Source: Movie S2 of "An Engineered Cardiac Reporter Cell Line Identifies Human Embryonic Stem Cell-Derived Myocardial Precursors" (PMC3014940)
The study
The authors put enhanced GFP under a mouse α-myosin heavy chain (αMHC) promoter fragment in the H9 human embryonic stem cell line, using a lentiviral vector. They differentiate the cells as embryoid bodies and test which cells switch the reporter on and what those cells become.

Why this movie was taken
It follows the fate of sorted cells. Embryoid bodies at day 8 of differentiation were dissociated to single cells, live GFP+ cells were sorted, and these were re-cultured in differentiation medium with a ROCK inhibitor (Y-27632) for 6 more days (day 14 in total). The living culture was then filmed in its plate by phase contrast video microscopy. The image is a single greyscale panel; no fluorescence is shown, so GFP cannot be read from it. Magnification 4X, a wider field than its companion Movie S1 (10X). Frame interval, duration and scale bar are not given.

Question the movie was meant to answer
What do the re-cultured cells do at day 14; does any part of the culture move, and if so where and with what timing?

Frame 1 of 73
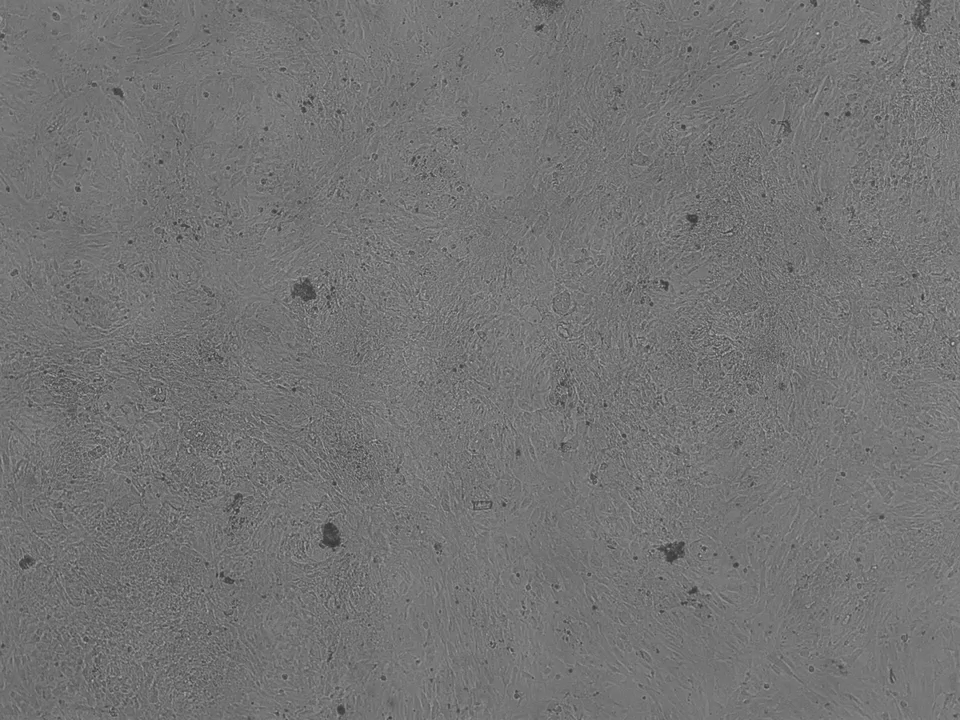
Six days after sorting, the αMHC-GFP+ cells and their progeny have re-established themselves as a nearly continuous attached sheet. Elongated cells lie side by side in streams that curve and swirl past one another, interrupted by denser, grainier patches where cells are probably piled up or more tightly packed. Dark clumps and small round bodies scattered over the sheet are most likely dead cells or aggregates left from dissociation and re-plating. The ROCK inhibitor will have helped the sorted single cells survive, since it blocks the actomyosin-driven blebbing and death that dissociated human pluripotent cells suffer.

αMHC is a cardiac motor protein, so its promoter should mark cells committed to the heart lineage, though day 8 reporter activity need not mean a finished myocyte. In working cardiomyocytes, an action potential admits calcium through L-type channels, the sarcoplasmic reticulum releases more, and myosin pulls on actin in the sarcomeres; gap junctions spread the impulse to neighbours. Immature cells often pace themselves.

The test is therefore functional: does any region shorten and relax rhythmically, and do separate regions keep time? One still cannot show contraction, and the spindle shapes alone cannot separate cardiomyocytes from fibroblast-like or smooth-muscle-like cells.

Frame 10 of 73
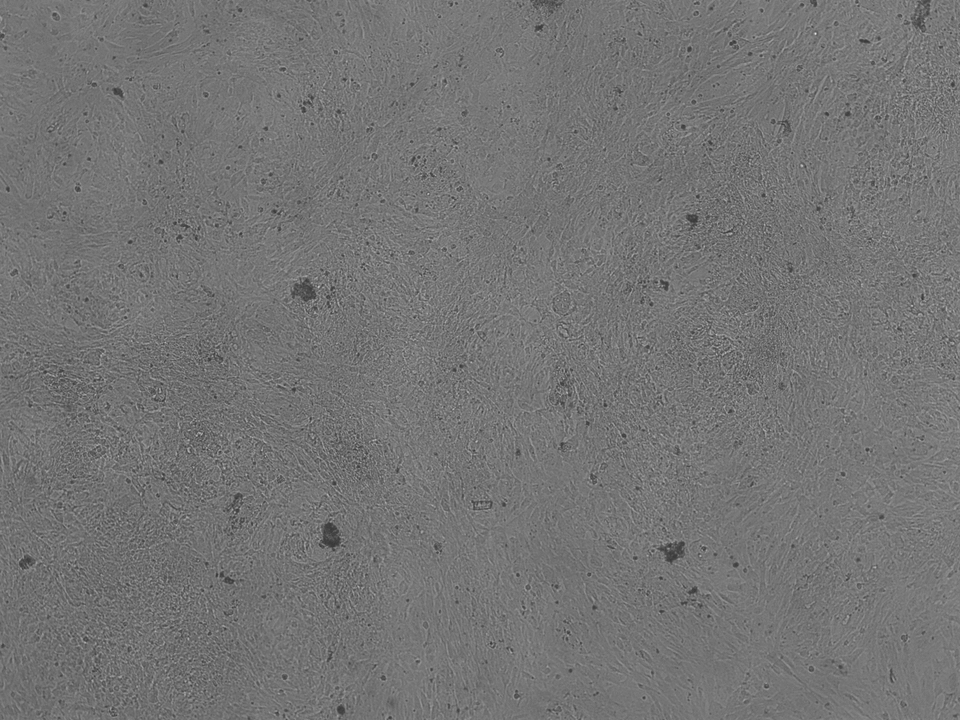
Parts of the sheet are beating: several separate groups of cells shorten and relax twice in these ten frames, around frames 3 and 9. The strongest is the compact, grainy patch beside the large dead clump. Its cells draw in toward the patch centre, a small body lying at its edge is tugged along, and everything returns to its starting position by the next frame. Other grainy areas on the same side of the field, and a broader band of dense cells on the opposite side, draw in during the same beats, while the spindle-cell areas between them stay still.

Inward shortening with full recoil, at the same sites twice, is what working sarcomeres would produce, so some sorted cells or their progeny have probably become functional cardiomyocytes. The beats are six frames apart and each lasts only one or two frames, which leaves a long relaxed phase for calcium to be pumped back into stores or out of the cell. After the first beat the opposite band is still partly shortened when the patch has let go, so the groups beat nearly, but not exactly, together.

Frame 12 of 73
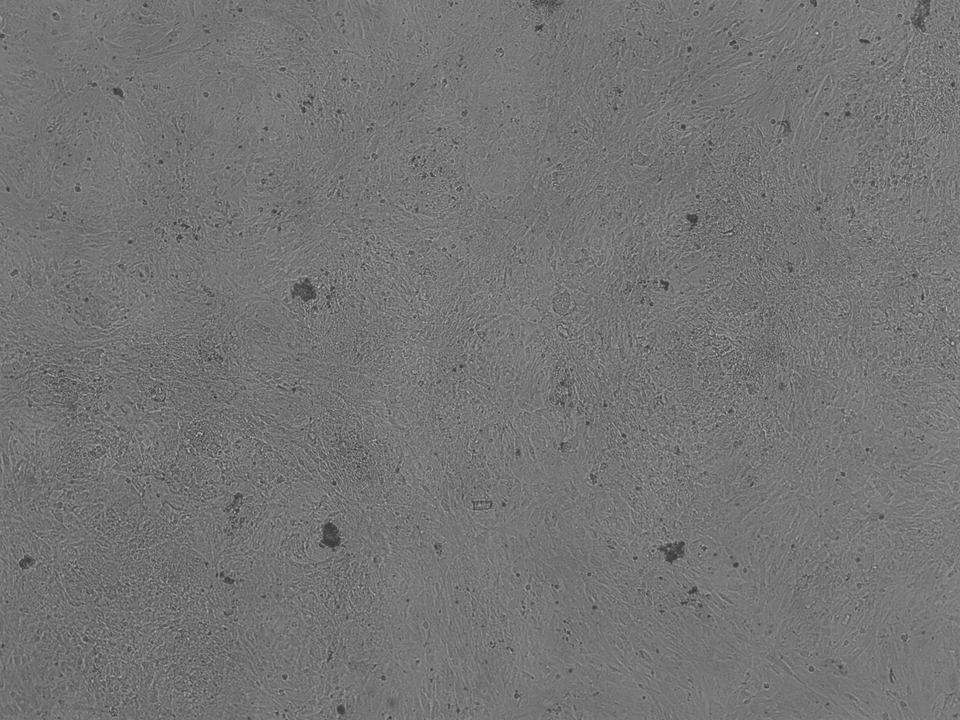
The beating cells are now relaxed. The compact patch, its neighbouring foci and the dense band on the opposite side all keep the same cell positions through these frames, just as they held still between the two earlier beats.

This is probably mechanical diastole: calcium has been cleared from the sarcomeres, the cells have returned to resting length, and pacemaking cells somewhere in the culture would be depolarising slowly toward threshold. The stillness is therefore part of the rhythm rather than a sign that the cells cannot contract. All the foci rest at once, which fits shared timing between them, by gap-junction coupling or by pacemakers of nearly equal rate.

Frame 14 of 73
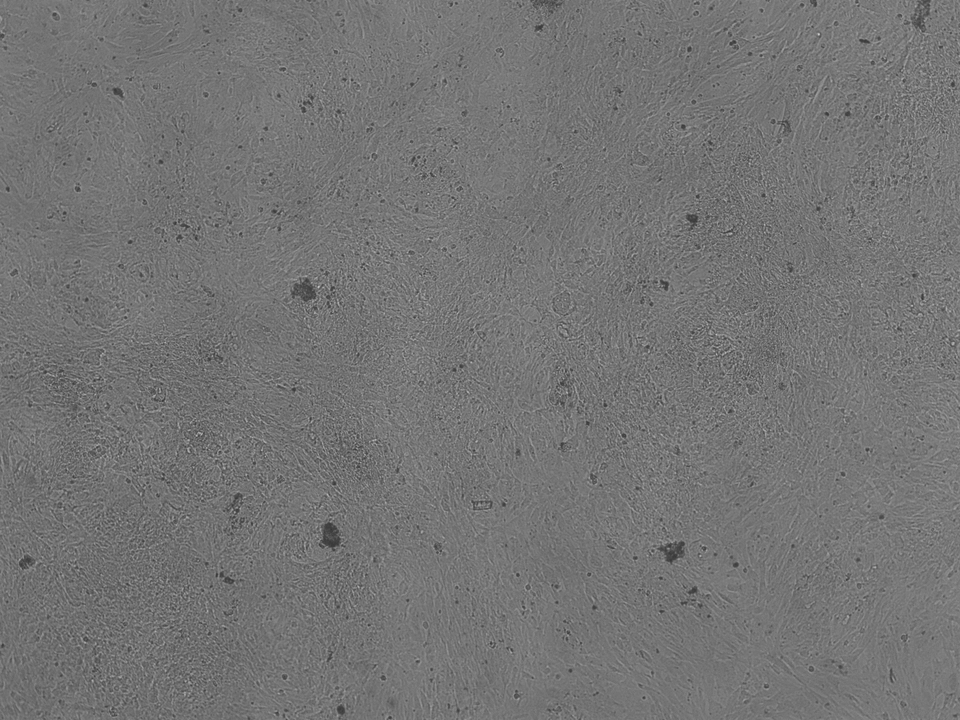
The sheet is still in the relaxed phase, with the compact patch, its bordering spindle cells and the other foci all holding their resting positions. The border of the patch is a good place to see the difference between rest and beat: during the last beat the patch pulled its edge inward, and now the same cells and small bodies lie back where they started.

That complete recoil says the neighbours stretch elastically rather than being dragged along. The dead clump a little further off barely moves even during beats, so the force probably fades over a short distance into firmly attached cells that do not shorten. With five frames passed since the last beat and an earlier interval of six, the next should be close.

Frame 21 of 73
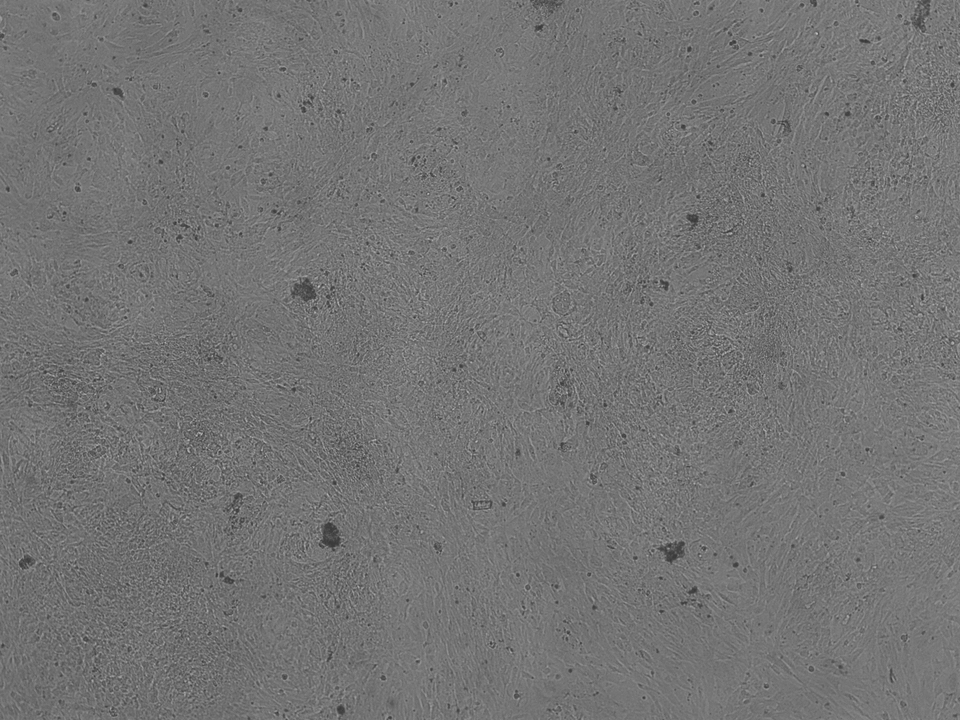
The foci beat twice more, around frames 15 and 21, so the six-frame rhythm seen earlier has continued without a missed beat. The dense band on the side of the field away from the large dead clump shortens strongly in both frames. The compact patch beside the clump and the foci near it show smaller movements, less than half of what the patch reached at its first beat.

The smaller movement could mean weaker shortening, but timing explains it better: the outer foci on the patch's side already begin to move in frame 20, one frame ahead of the opposite band, so frame 21 probably catches that side as it relaxes. A twitch this brief is easily caught off its peak. The groups thus share one rate while their order within a beat differs by a fraction of a frame. Either an impulse is spreading across the sheet through coupled cells, or separate pacemakers of similar rate are running almost in step.

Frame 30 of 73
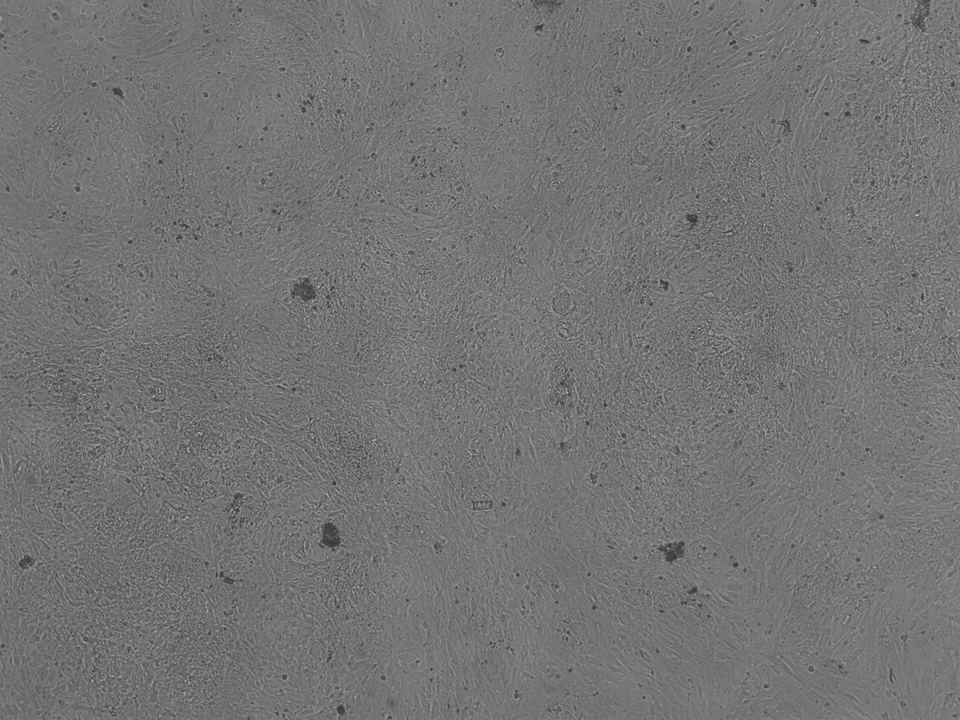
The sheet beats once in this stretch, at frame 27, and this time the foci on both sides of the field are caught contracting together. The compact patch pulls in around its centre, the foci near it and the dense band opposite do the same, and by frame 28 nearly all are back at rest, where they stay to frame 30. The swirl of spindle cells around the large dead clump hardly moves.

Cells that hold still while a neighbouring patch shortens are probably not contracting themselves; they may be stromal-like progeny, or myocytes without organised sarcomeres. They do not silence the beating areas, although in other cardiac cultures coupled non-excitable cells can drain a pacemaker's current.

The interval is again six frames. Single human embryonic stem cell-derived cardiomyocytes beat about once a second with twitches near 0.2 s (PMC3356329). If these cells keep that pace, which is a guess, six frames would be about one second.

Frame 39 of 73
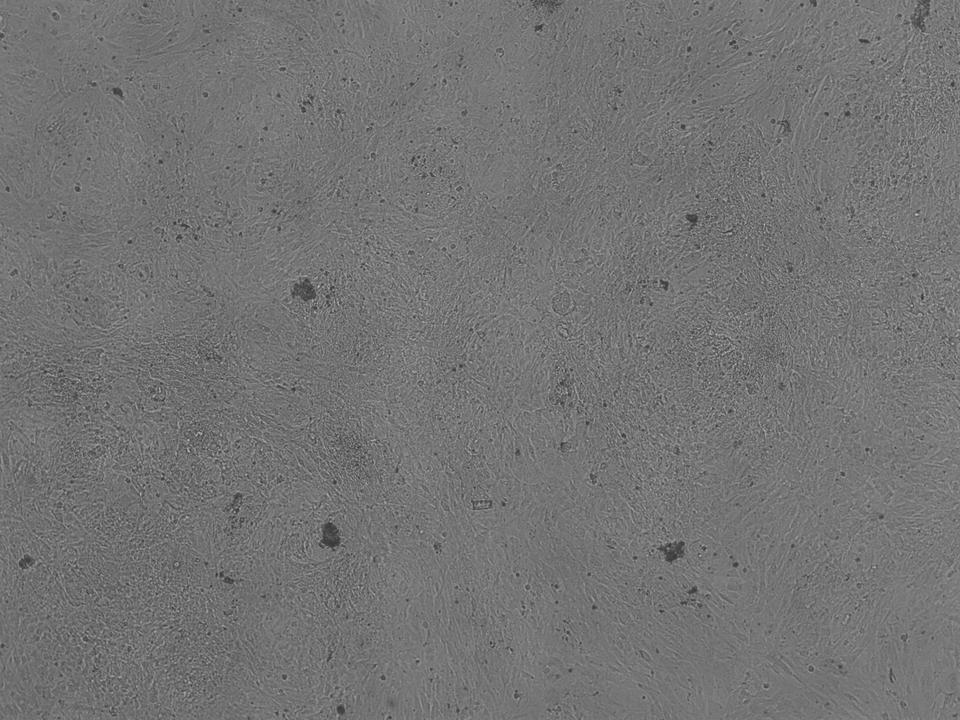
The foci beat at frame 33 and again begin at frame 39, keeping the six-frame interval, and the delay between the two sides of the field is now plain. At frame 33 the compact patch beside the large dead clump and its neighbours are fully drawn in, and they let go by frame 34 while the dense band on the opposite side is still partly shortened. At frame 39 the patch side is near full contraction and the opposite band has not yet moved at all.

The patch side therefore leads. That fits an impulse starting there and reaching the far cells later, probably through gap junctions in cells that themselves move little. Two pacemakers with slightly different timing would look similar.

The darkening and softening of the patch are its cells bunching as they shorten. The patch shows the largest movement in the field, yet only a fraction of a cell length, which is why it is so easily missed at this magnification.

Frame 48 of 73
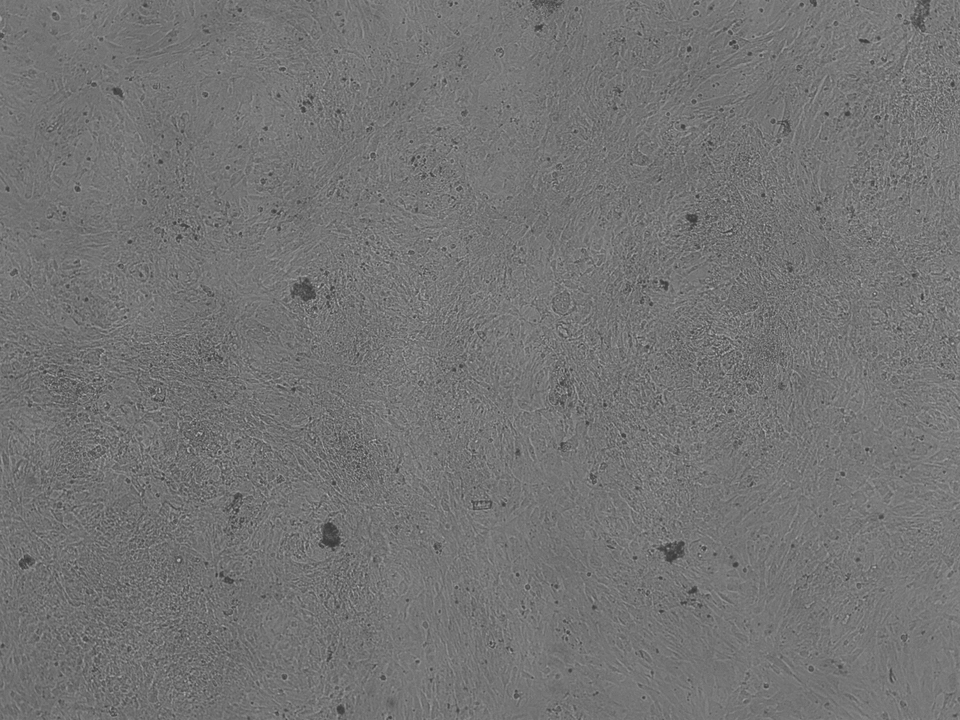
The beat that began in the compact patch reaches the dense band on the opposite side in frame 40, when the patch has largely relaxed. The whole set then rests until frame 46, when the foci on both sides contract together and release by frame 47. The interval, about six to seven frames, is slightly longer than the earlier ones.

The compact patch's loss and return of grain is thus a real twitch: its cells draw toward a common centre and recoil, and the other foci do the same in that frame while the spindle-cell areas stay still. Compression noise would not pull cells toward a centre or keep a shared rhythm.

The delay between the sides varies from nearly a frame to too short to resolve. Variable delay fits loose coupling, with the impulse crossing a zone of few or immature myocytes, or two pacemakers that pull each other into step. Without voltage or calcium imaging the two cannot be separated.

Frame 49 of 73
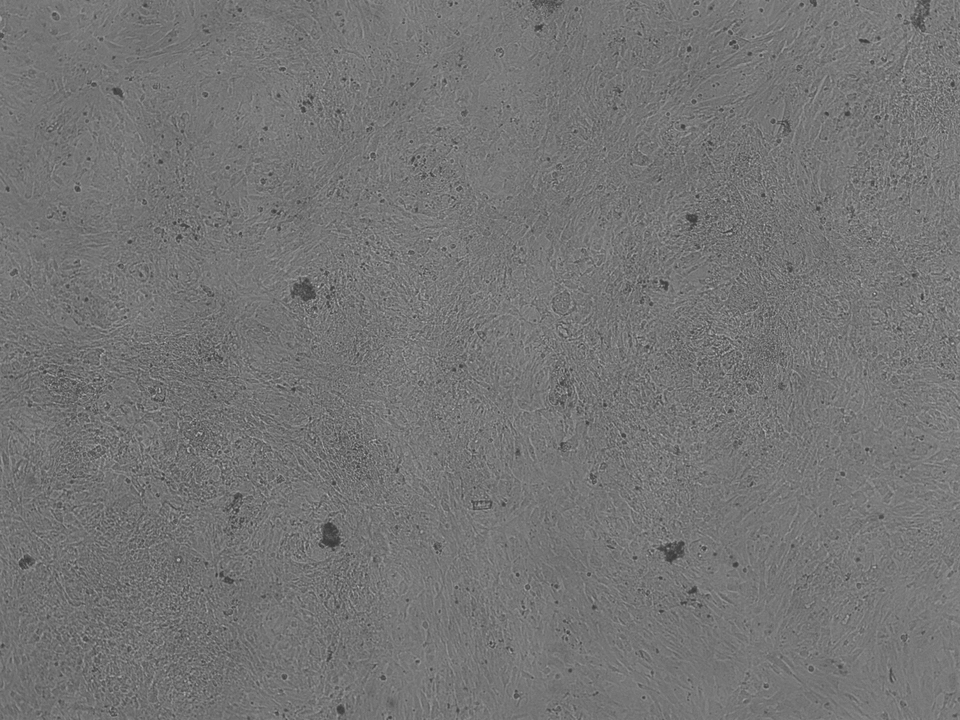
The cells are in the relaxed phase over this single-frame step. The compact patch, the spindle cells fanning out from it and the foci across the field all hold the resting positions they returned to after the beat at frame 46.

Full relaxation between beats means that calcium is being cleared well before the next impulse, so the cells are not stuck in partial contracture. The small differences in cell texture are spread evenly over the field, including areas that never beat, so they carry no contraction.

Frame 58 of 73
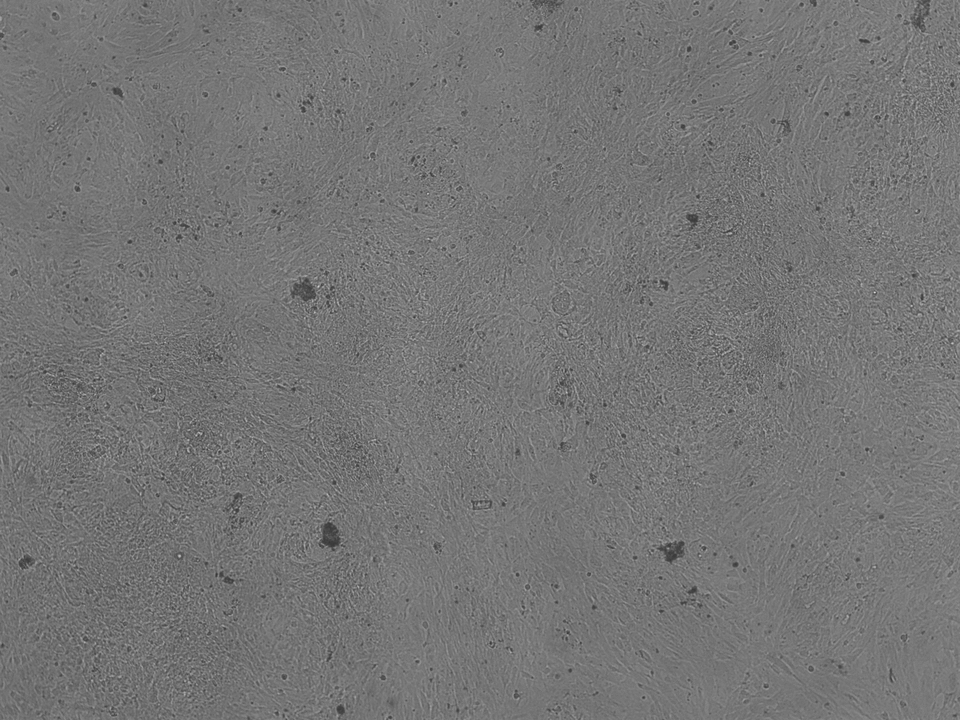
The sheet beats twice, and the leading side switches. In frame 52 the compact patch beside the large dead clump and its neighbours contract while most of the opposite band is barely moving; the band follows in frame 53, as it did in the beat that began at frame 39. At frame 58 the order is reversed: the opposite band is strongly contracted, the patch is part-way, and the outermost foci on the patch's side have hardly started.

A change of leading site is known from other cultures: in mouse cardiomyocyte monolayers the origin of the spontaneous impulse shifts often, and another region takes over when the current pacemaker slows (PMC9541716). Something similar may be happening here, since the band fired after about five and a half frames, sooner than the six to six and a half before.

One small bright body over non-beating grainy cells creeps steadily in one direction without recoil, as other loose bodies do. It is drifting in the medium, not being pulled by the beat.

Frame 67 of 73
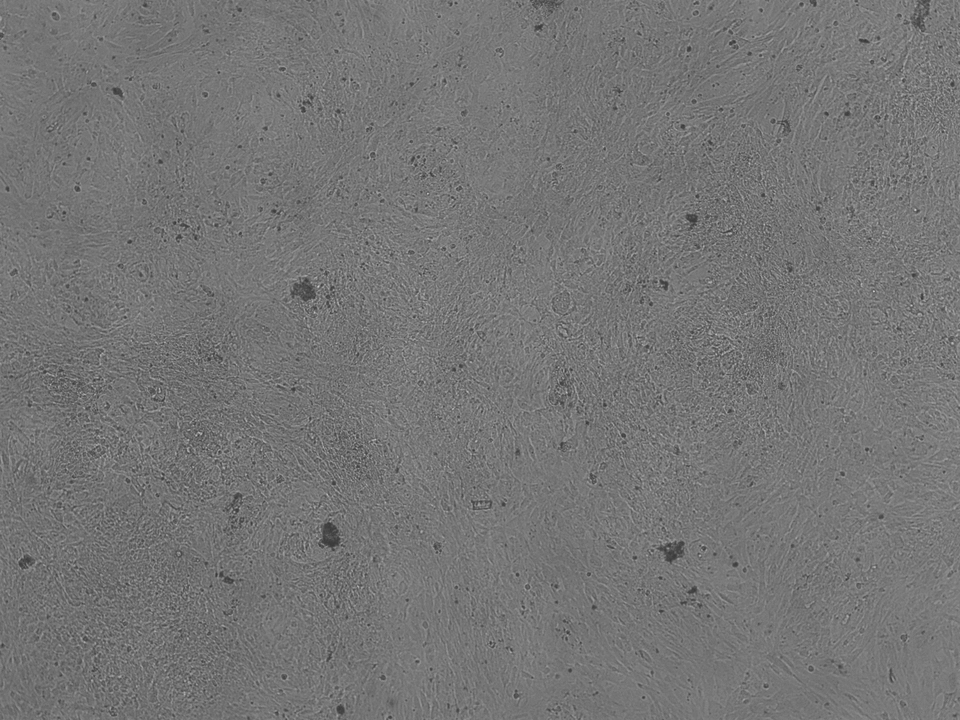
The band opposite the compact patch keeps the lead. In frame 59 the outer foci on the patch's side complete the beat that the band began at 58. At the next beat the band is fully contracted in frame 63, with the patch part-way, and the outer foci on the patch's side peak only in frame 64. All have relaxed by frames 65 to 67.

Two beats in a row with the same reversed order make a sampling accident unlikely. The interval has also shortened to about five frames. In coupled cardiac cells the fastest site normally sets the pace, because it reaches threshold first and triggers the rest, so a band that has sped up, or a patch that has slowed, would explain both the faster rhythm and the new direction.

The small bright body drifts on slowly and fades as it passes out of focus, unrelated to the beat. The spindle-cell areas between the foci again stay still.

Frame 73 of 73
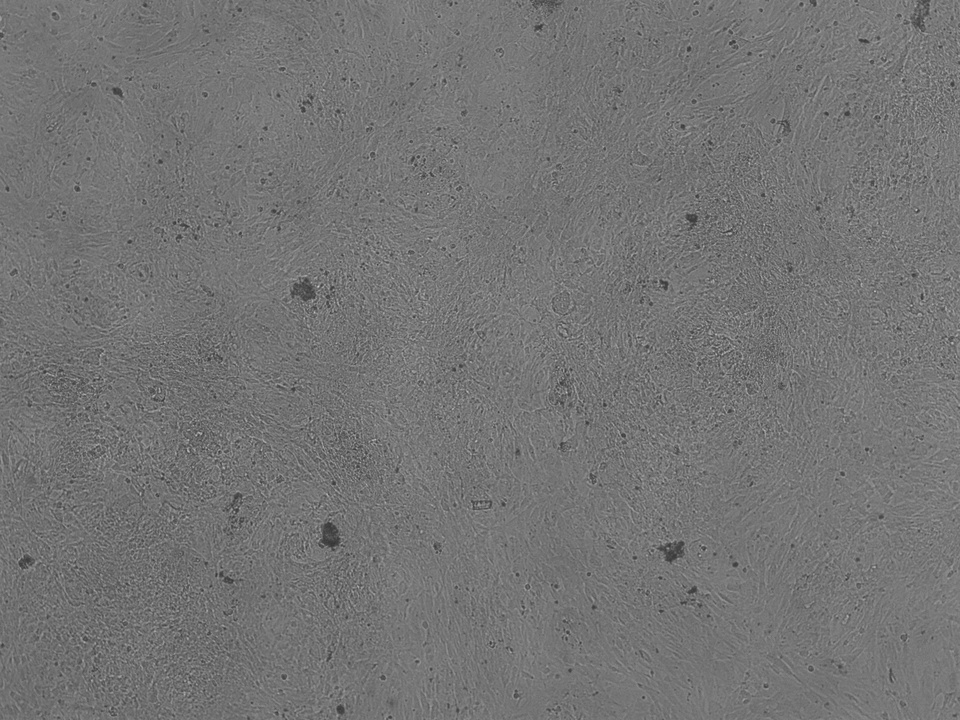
The foci beat once more and then rest to the end of the film. The dense band opposite the compact patch starts alone in frame 68; in frame 69 the patch, its neighbours and the outermost focus on the band's own side contract while the band is already relaxing. From frame 70 the beating areas lie back at rest.

This is the clearest sign that the beat now starts in the band, because cells on either side of it follow. Spread in both directions from one starting site fits conduction through coupled myocytes better than independent groups, though the frame rate is too coarse to measure a speed.

The sorted cells or their progeny thus form a layer with several spontaneously beating foci among cells that stay still. This supports a cardiomyocyte fate for part of the population. Whether the still cells are immature myocytes or other cell types needs troponin staining and calcium imaging.

